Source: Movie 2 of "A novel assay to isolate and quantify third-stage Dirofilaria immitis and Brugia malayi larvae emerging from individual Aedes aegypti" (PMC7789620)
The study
The authors infect mosquitoes with filarial nematodes through a membrane feeder. Later they put each live mosquito, wetted with 70% ethanol and rinsed, into a well of a 96-well plate with 200 µl culture medium (DMEM) at 37 °C for 60 min. Larvae that leave the mosquito and sink to the bottom of the well are called eL3 (emerging third-stage larvae) and are counted on an inverted microscope.

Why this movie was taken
It illustrates the larvae scored in the assay. The mosquito was a susceptible Aedes aegypti strain (Black Eye Liverpool), 14 days after infection with D. immitis (dog heartworm). Single panel: two eL3 in the well, with part of another at the top of the frame. No stain or fluorescent marker is described; the pink-purple background is not explained, nor is the small spindle-shaped object at the right. Frame interval, scale and the magnification of this movie are not given.

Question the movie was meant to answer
What do the larvae in the well look like after the assay, and what, if anything, do they do?

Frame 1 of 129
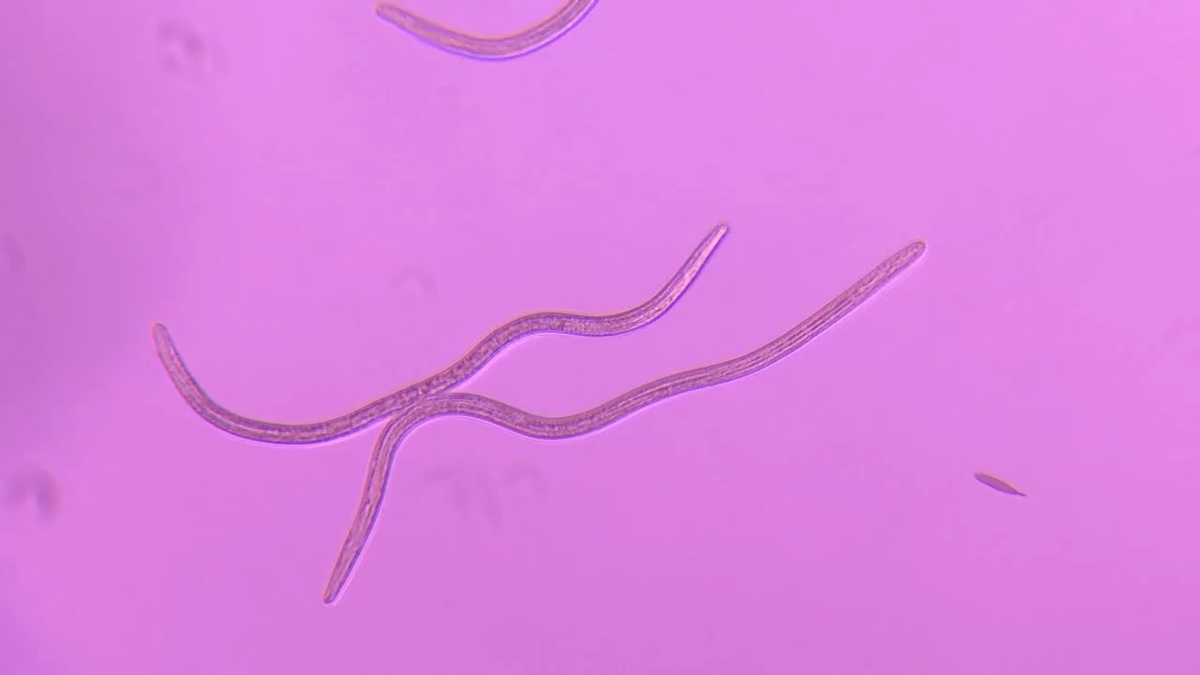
These are infective third-stage larvae of *Dirofilaria immitis* that have left their mosquito and settled in culture medium. In *Aedes aegypti*, this parasite is known to develop inside cells of the Malpighian tubules, then to migrate through the body cavity to the head and the sheath of the proboscis, and to be left on host skin in a drop of haemolymph when the mosquito feeds [PMC9753289]. In the related *Brugia*, third-stage larvae thrash vigorously in warm medium and slow and coil as it cools [PMC7302863], so the 37 °C well probably mimics arrival at a warm host. The assay thus probes which larvae are mature and active enough to get out.

Each larva is a tube of flexible cuticle and hypodermis lined with longitudinal muscle only, around a pressurised body cavity. Muscle shortening on one side bends the body, and the pressure and cuticle resist and help restore it, so alternating contraction produces waves.

Here two whole larvae touch, the mid-body of one against the bent shoulder of the other, and a third lies partly outside the field. Their outlines are smooth and unbroken, and fine lengthwise lines and granular contents, probably gut and surrounding tissue, fill them end to end, so they look structurally intact. Their several shallow, alternating bends suit undulating worms, but one frame cannot prove movement. The small spindle nearby is probably a shed mosquito scale.

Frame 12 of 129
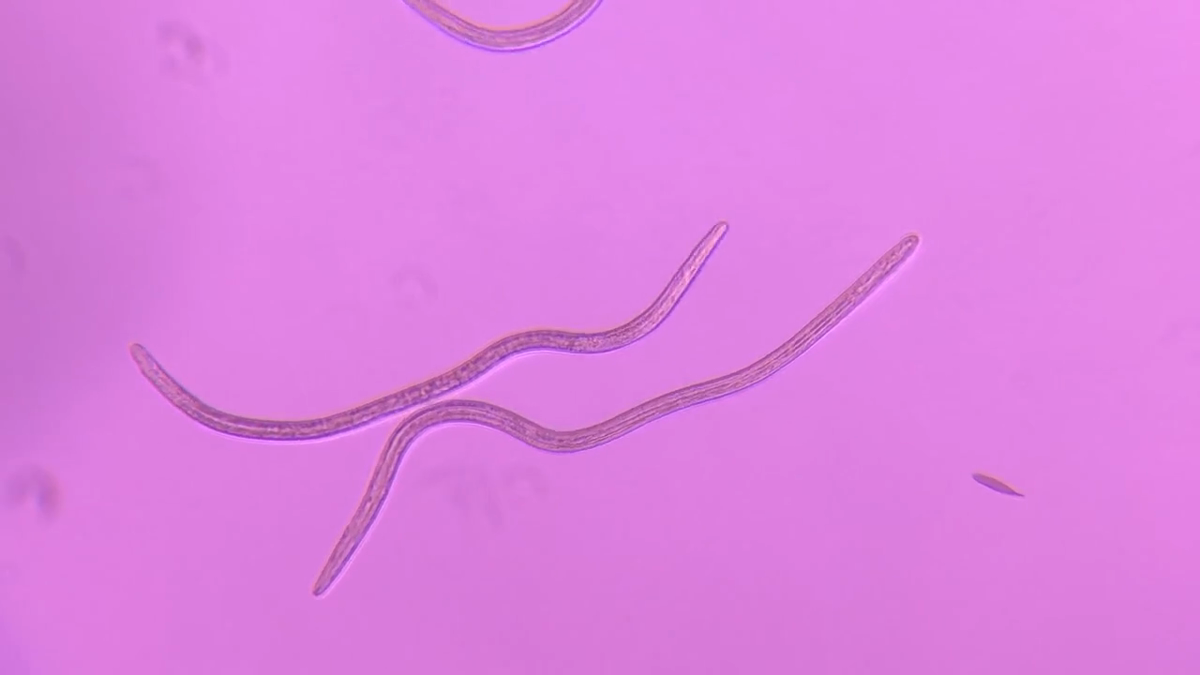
The larvae are alive and bending themselves, which settles the question the first frame left open. The free end of the upper larva nearest its neighbour swings one way, returns past its starting position, then swings back. The third larva's tip repeatedly leaves and re-enters the field. The scale and background debris barely move, so drifting medium cannot explain this.

Reversals like these fit longitudinal muscle shortening alternately on opposite sides of the pressurised body. In *Ascaris* and *C. elegans*, acetylcholine excites one side while GABA relaxes the other; filarial larvae probably use similar circuitry, though nothing here shows it.

The motion is not uniform along the body. The upper larva's opposite end gradually straightens its hook, while the lower larva deepens its mid-body bend and moves slightly away from its neighbour. Neither travels far, perhaps because smooth plastic and thin medium give little purchase compared with mosquito tissue or skin.

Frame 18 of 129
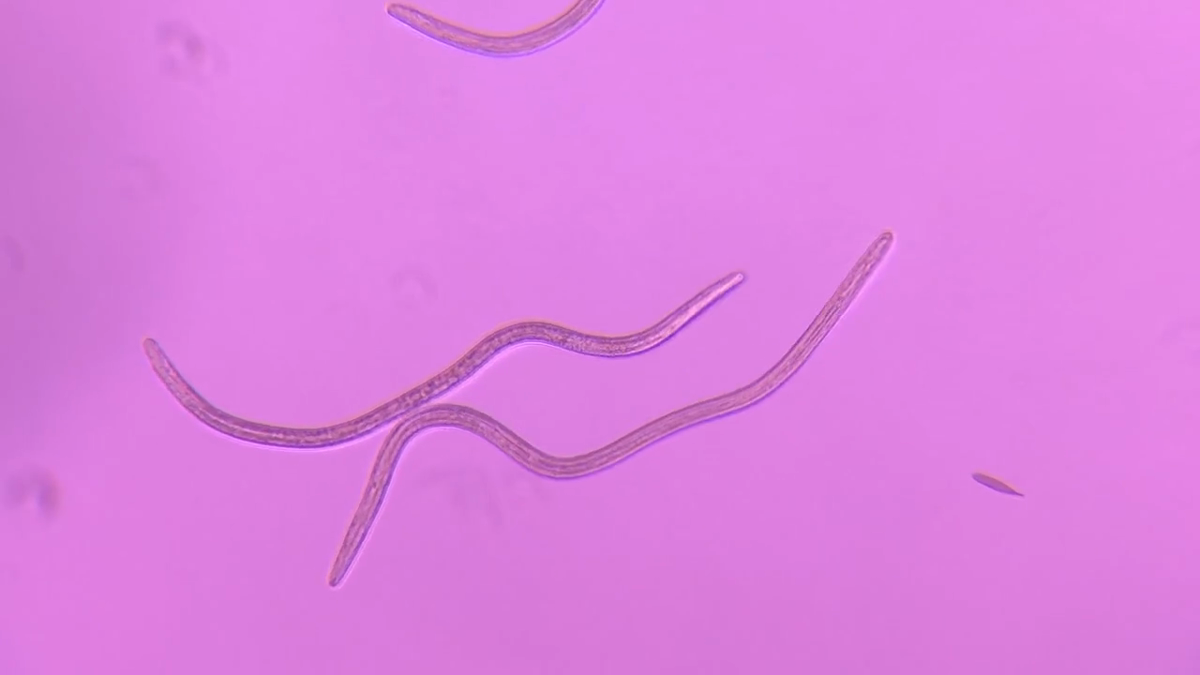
Each larva is controlling different stretches of its body independently. The lower larva deepens its mid-body bend and tightens its shoulder, then, mostly in the later part of the interval, adds a new curve near its far end, which swings toward its neighbour. Its two ends draw closer together, as expected when a body of nearly fixed length folds more deeply. This probably reflects local shortening of longitudinal muscle on the inner side of each curve while the opposite side lengthens. The new curve lies far from where the larvae meet, so a push from the neighbour is unlikely.

The upper larva, meanwhile, steadily opens the curve behind its free end, lowering the tip toward the other larva, while the third larva's tip swings into view and then withdraws almost to the edge of the field.

The lower larva's main bend grows nearly in place rather than clearly passing along the body. Such bending would give little thrust, another possible reason for the poor travel besides lack of purchase.

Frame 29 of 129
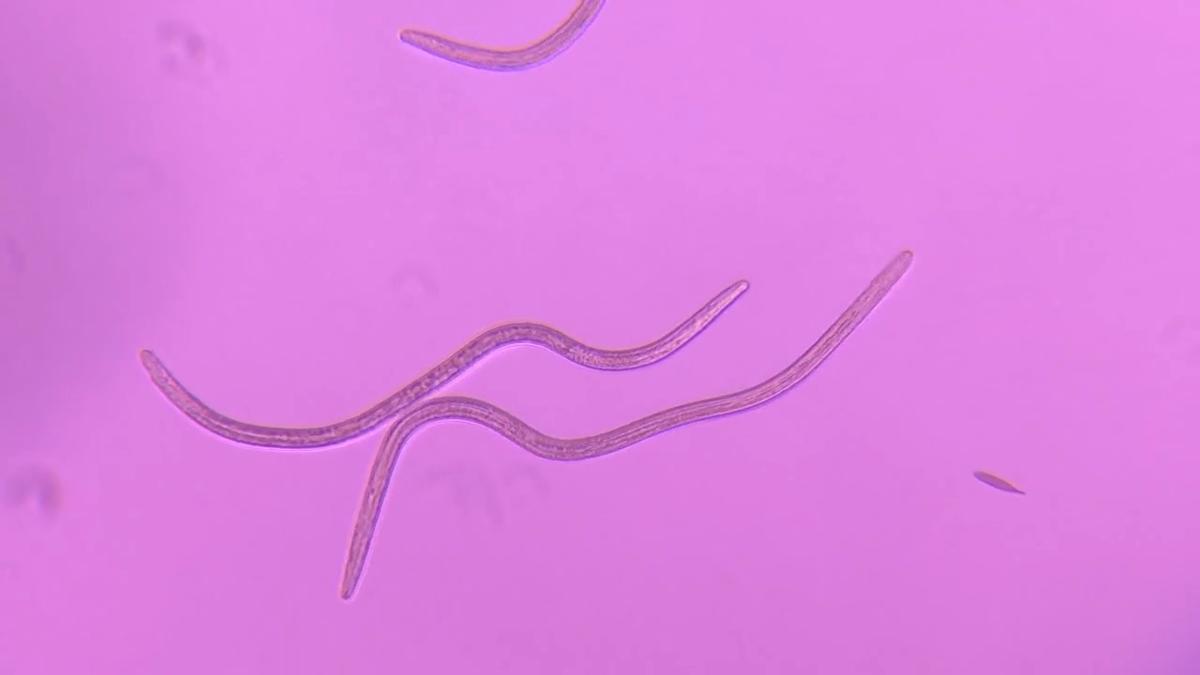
The lower larva now reverses part of the fold it had been building. It first tightens a little further, drawing its ends closer together and its shoulder slightly off its neighbour. Then its mid-body bend becomes shallower and its far arm swings outward, while the shoulder comes back toward the neighbour. Muscle on the bend's inner side is probably lengthening, with cuticle recoil or contraction on the opposite side helping; the frames cannot separate these. The short arm does not open with the rest: it swings out briefly, then twice swings back inward, so the shoulder stays tightly bent. Shoulder and far arm are therefore controlled separately.

The upper larva deepens its mid-body crest and the dip beyond it, each by roughly ten degrees, and its hooked end shows no net opening.

The third larva's visible arc advances, retreats and advances again, about seven frames from one advance to the next and not in step with the lower larva's inward swings. Such different timing suggests each worm sets its own rhythm. Because the whole visible arc shifts, the driving bend may lie outside the field.

The lower larva's bend still grows and fades nearly in place. At this small, viscosity-dominated scale, such back-and-forth bending largely cancels its own thrust.

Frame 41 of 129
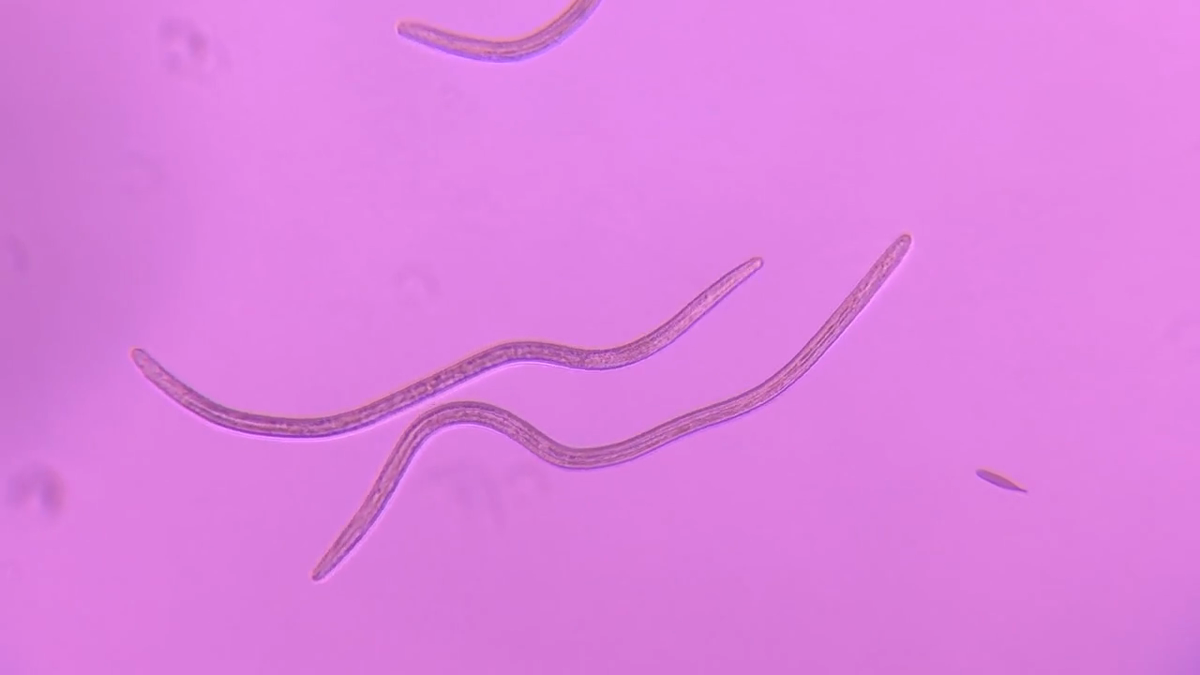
The upper larva now straightens its mid-body as well as its end. Its central crest eases slightly at first, then flattens abruptly late in the interval as both ends lift, leaving the tips farther apart than at the start. Probably the shortened muscle along the bend's inner side relaxes, with cuticle recoil or opposing contraction helping. A change in internal texture stays on the same flank just beyond the crest, so this bend too fades roughly in place rather than travelling along the body.

The lower larva keeps unfolding for most of the interval, then begins to fold again. Its shorter arm swings outward, drifts partly back, then swings out once more, but in that last step its mid-body trough deepens and its far arm curls inward, so its two ends have already begun to approach. Its shoulder parts from the neighbour, comes partway back and stays clear. Both larvae still move once the gap opens, so neither needs contact to bend.

The third larva withdraws and advances twice meanwhile, supporting separate rhythms. All three remain active, yet none makes clear headway.

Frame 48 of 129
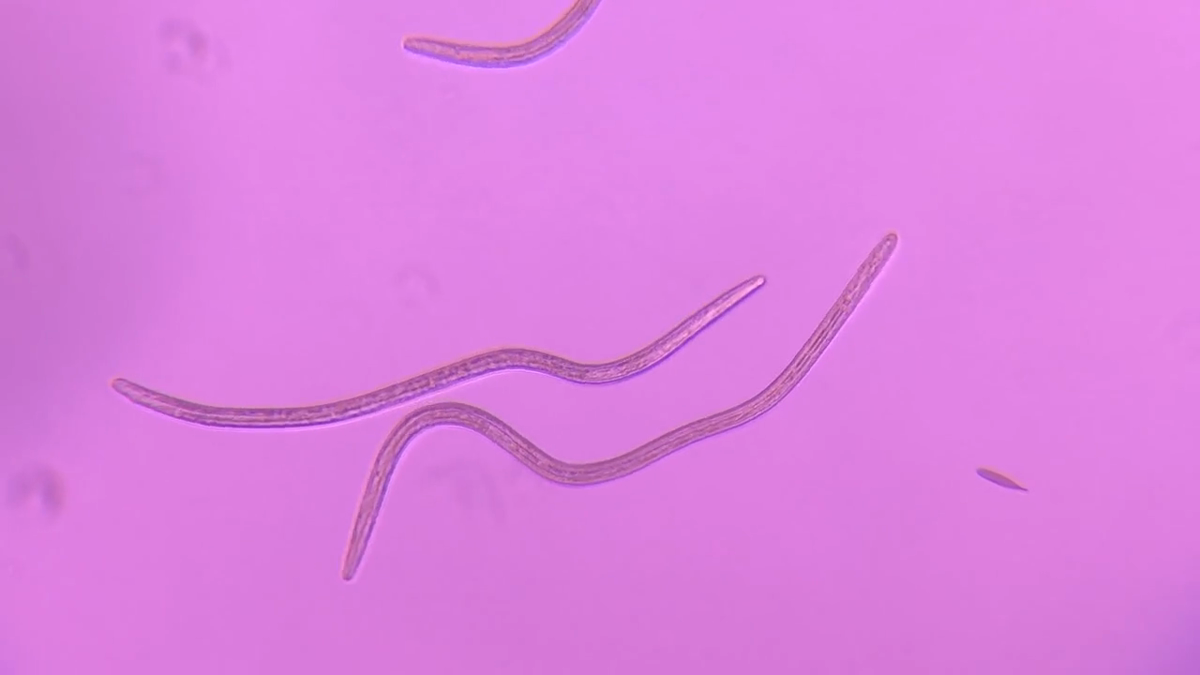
The lower larva now folds much faster than before. After a slow start its shorter arm snaps inward over about two frames, tightening the shoulder and bringing it against the neighbour. It then reopens partway, more slowly, and the larvae separate. Fast closing with slower release suggests a burst of contraction in longitudinal muscle along the bend's inner side, followed by relaxation and probably cuticle recoil. Its far end also curves inward, mostly afterward, so the two ends are timed separately.

The sharpest part of the fold now seems slightly nearer the short arm's tip. That hints at some spread along the body, but the shift is very small, and the larva still gains no clear ground.

The upper larva keeps opening the curve at its outer end, continuing after contact is lost, so it is probably driving this itself. Its mid-body flattening partly reverses, as the dip beyond the crest deepens again. The third larva withdraws and advances once more, at about the same seven-frame spacing as its earlier advances, so its bending is strikingly regular beside its neighbours'.

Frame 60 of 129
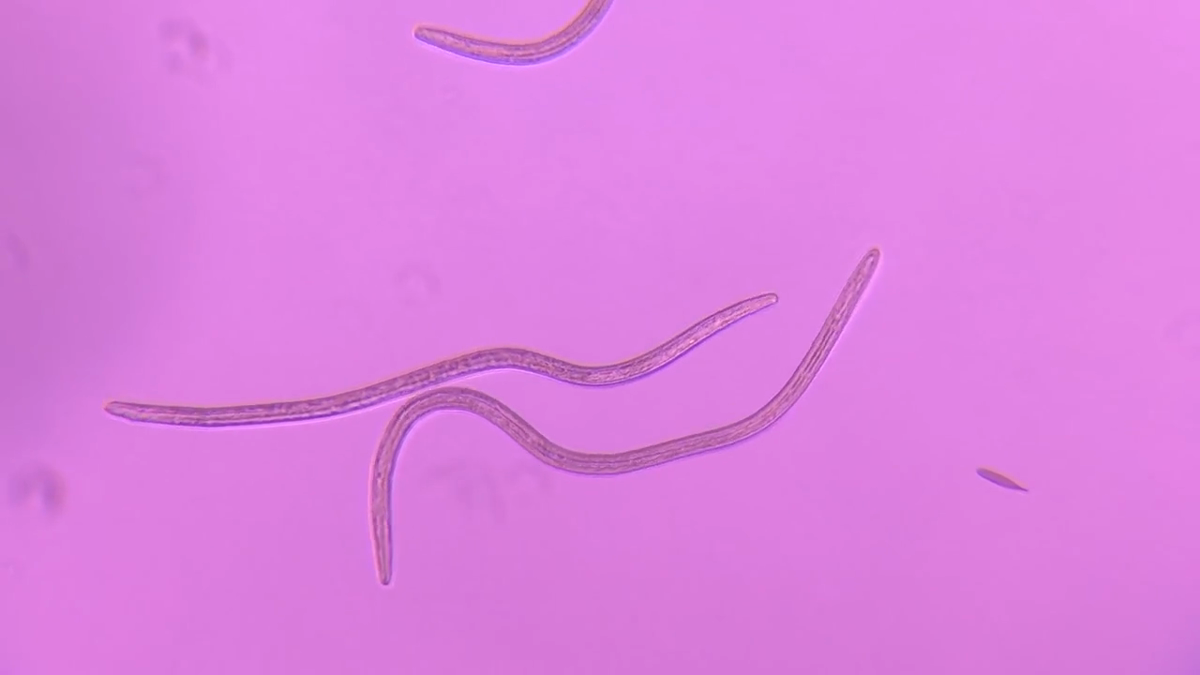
The lower larva folds again, in steps. Its short arm swings inward quickly, largely holds, then swings again near the end. In that last step the mid-body trough flattens while a sharper curve forms in the far arm, drawing the two tips closer. Muscle along the trough's inner side is probably relaxing as same-side muscle farther along shortens. This could be a bend starting to travel toward the far end, but the shoulder stays almost in place, so two separate local changes fit as well. A full travelling wave is still not shown.

The upper larva first holds its shape, then steadily lowers both ends. One end is now nearly straight; the other begins to curve over near its tip, opposite to the bend behind it. A new local contraction there seems likely, since that tip touches nothing.

The third larva withdraws, advances and withdraws again. All three stay active without clear travel.

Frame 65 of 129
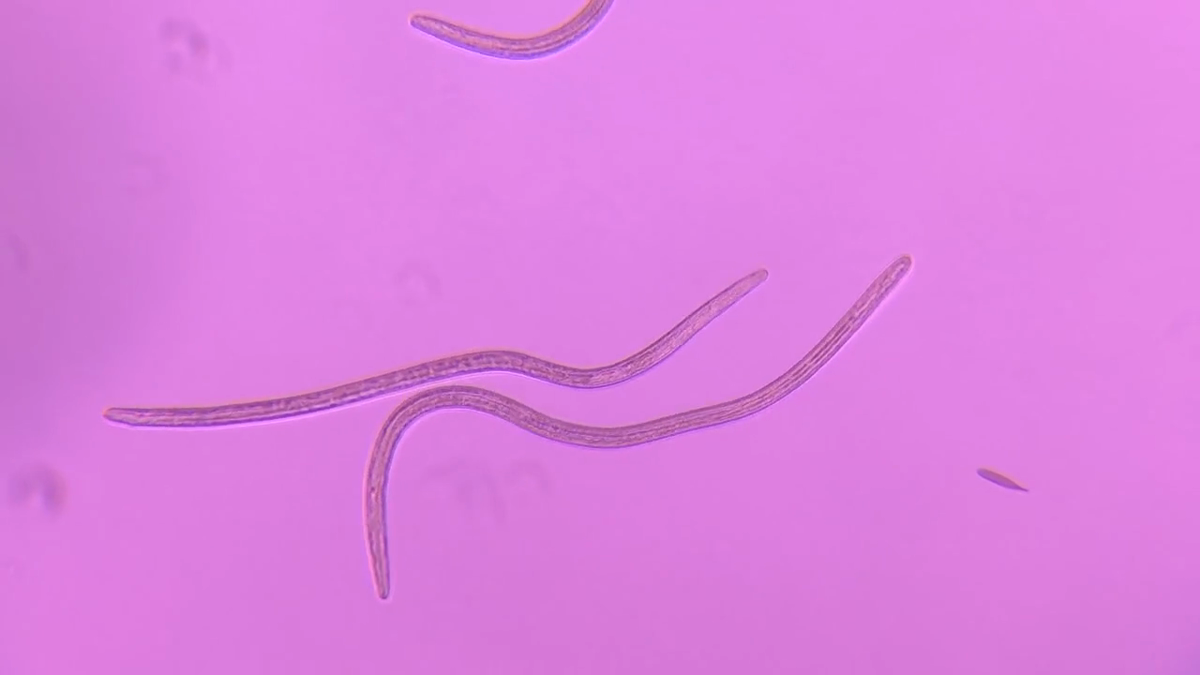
The lower larva releases the far-arm curve it had just formed. It holds nearly still at first, then its far tip swings outward with increasing speed, while the trough flattens further and the short arm extends slightly. Longitudinal muscle inside the far curve is probably relaxing, helped by cuticle recoil or opposing contraction. The curve broadens and fades roughly where it formed instead of moving on to the tip, which weakens the earlier suggestion of a travelling bend and favours separate local contractions.

The upper larva quickly undoes the new curl near its tip: the end straightens and lifts, then begins to lower again. The muscle activity behind that curl was therefore probably brief. Its opposite end loses its remaining sag, mainly late in the interval.

The third larva's visible arc advances, then withdraws past its starting position. All three still bend on separate schedules, without clear travel.

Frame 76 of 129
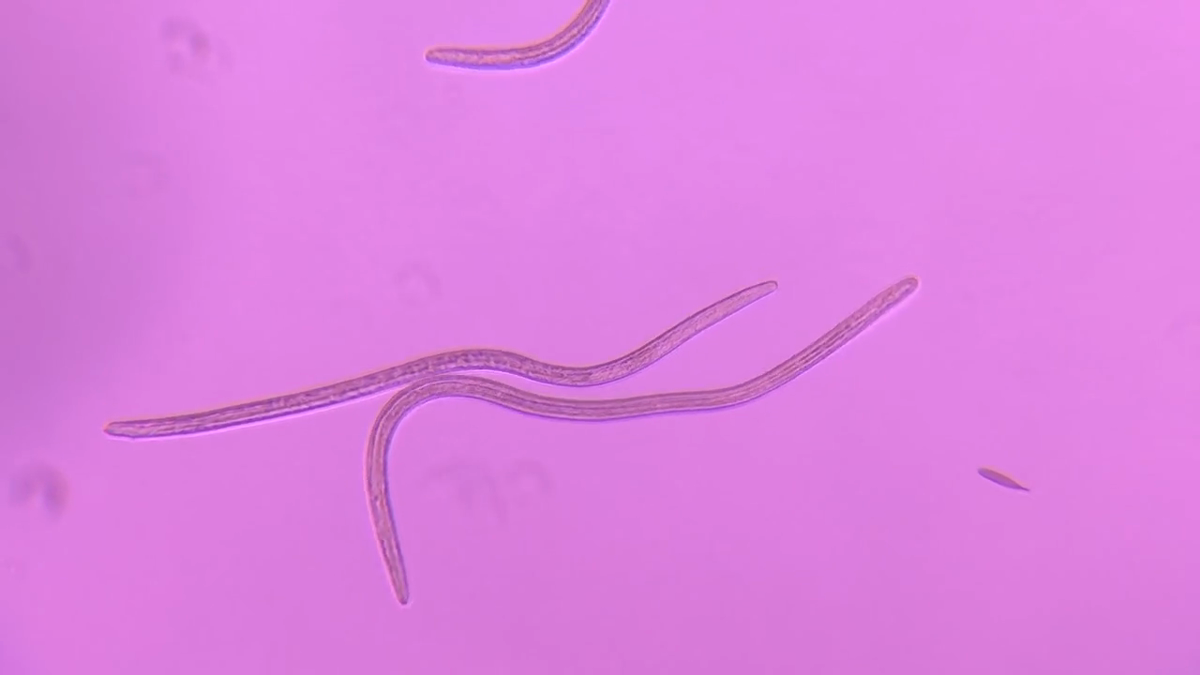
The lower larva repeats one coordinated bending pattern. Its short arm swings inward, its mid-body trough flattens and a sharper curve forms in the far arm. All three changes then reverse within a few frames, pause, and return quickly at the end. Probably longitudinal muscle inside the shoulder and far curve shortens while muscle inside the trough relaxes, so these regions can act together as well as separately. The far curve reappears in roughly the same place instead of running to the tip, again favouring near-standing bends that give little thrust. The shoulder meets the neighbour with each fold and parts during release.

The third larva's arc advances, withdraws and advances almost in step with the lower one, so my claim of separate schedules does not hold here. Chance matching or weak coupling through the medium could explain this; two cycles cannot decide.

The upper larva's free end dips, rises and dips on slightly earlier timing, while its opposite end lowers late.

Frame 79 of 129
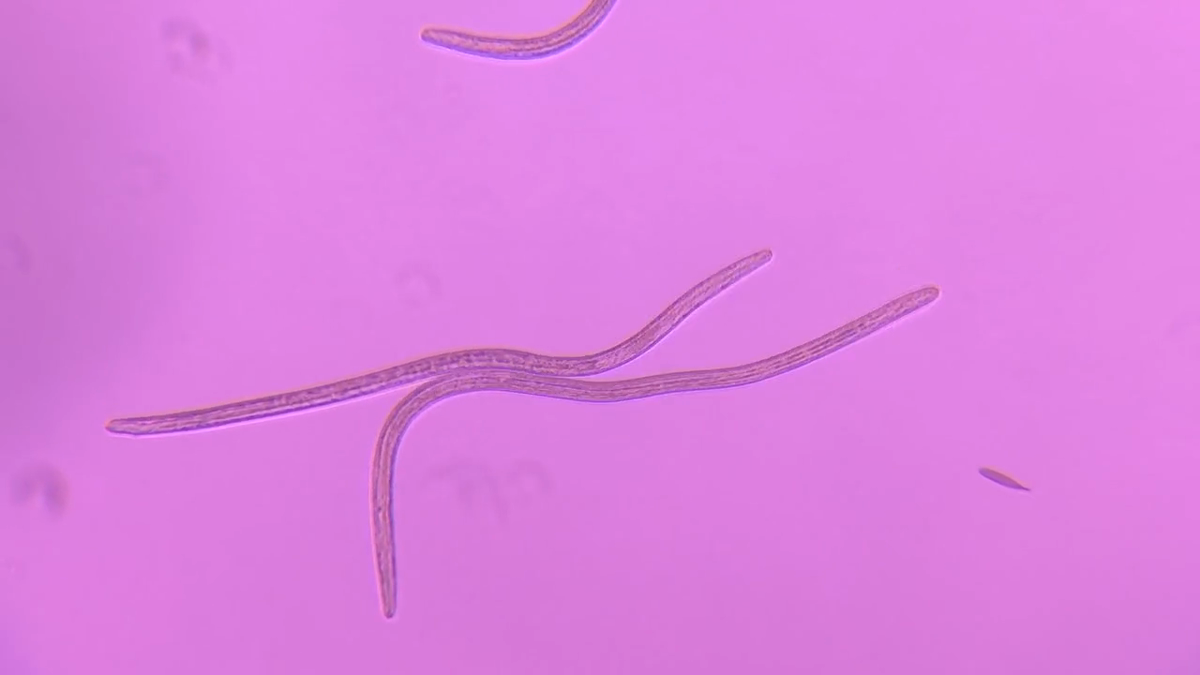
The lower larva unfolds again, but this release is not the mirror image of the last one. Its far curve opens first, carrying that tip outward before slowing, and the short arm swings out more in the final step. The mid-body trough becomes shallower instead of deepening, so the "one coordinated pattern" I described is less fixed than I suggested. Longitudinal muscle inside all three bends probably relaxes together, with cuticle recoil helping.

As the shoulder broadens, a longer stretch of this larva lies against its neighbour. The upper larva meanwhile raises its free end steadily, sharpening the bend behind it as its mid-body crest flattens. That begins while a clear gap remains at the bend, so active contraction is likelier than a push, although contact could help later. Its opposite end barely moves.

The third larva withdraws during the lower one's release, extending their matched timing. The shed scale stays put, so bulk drift is not the cause, but chance remains possible.

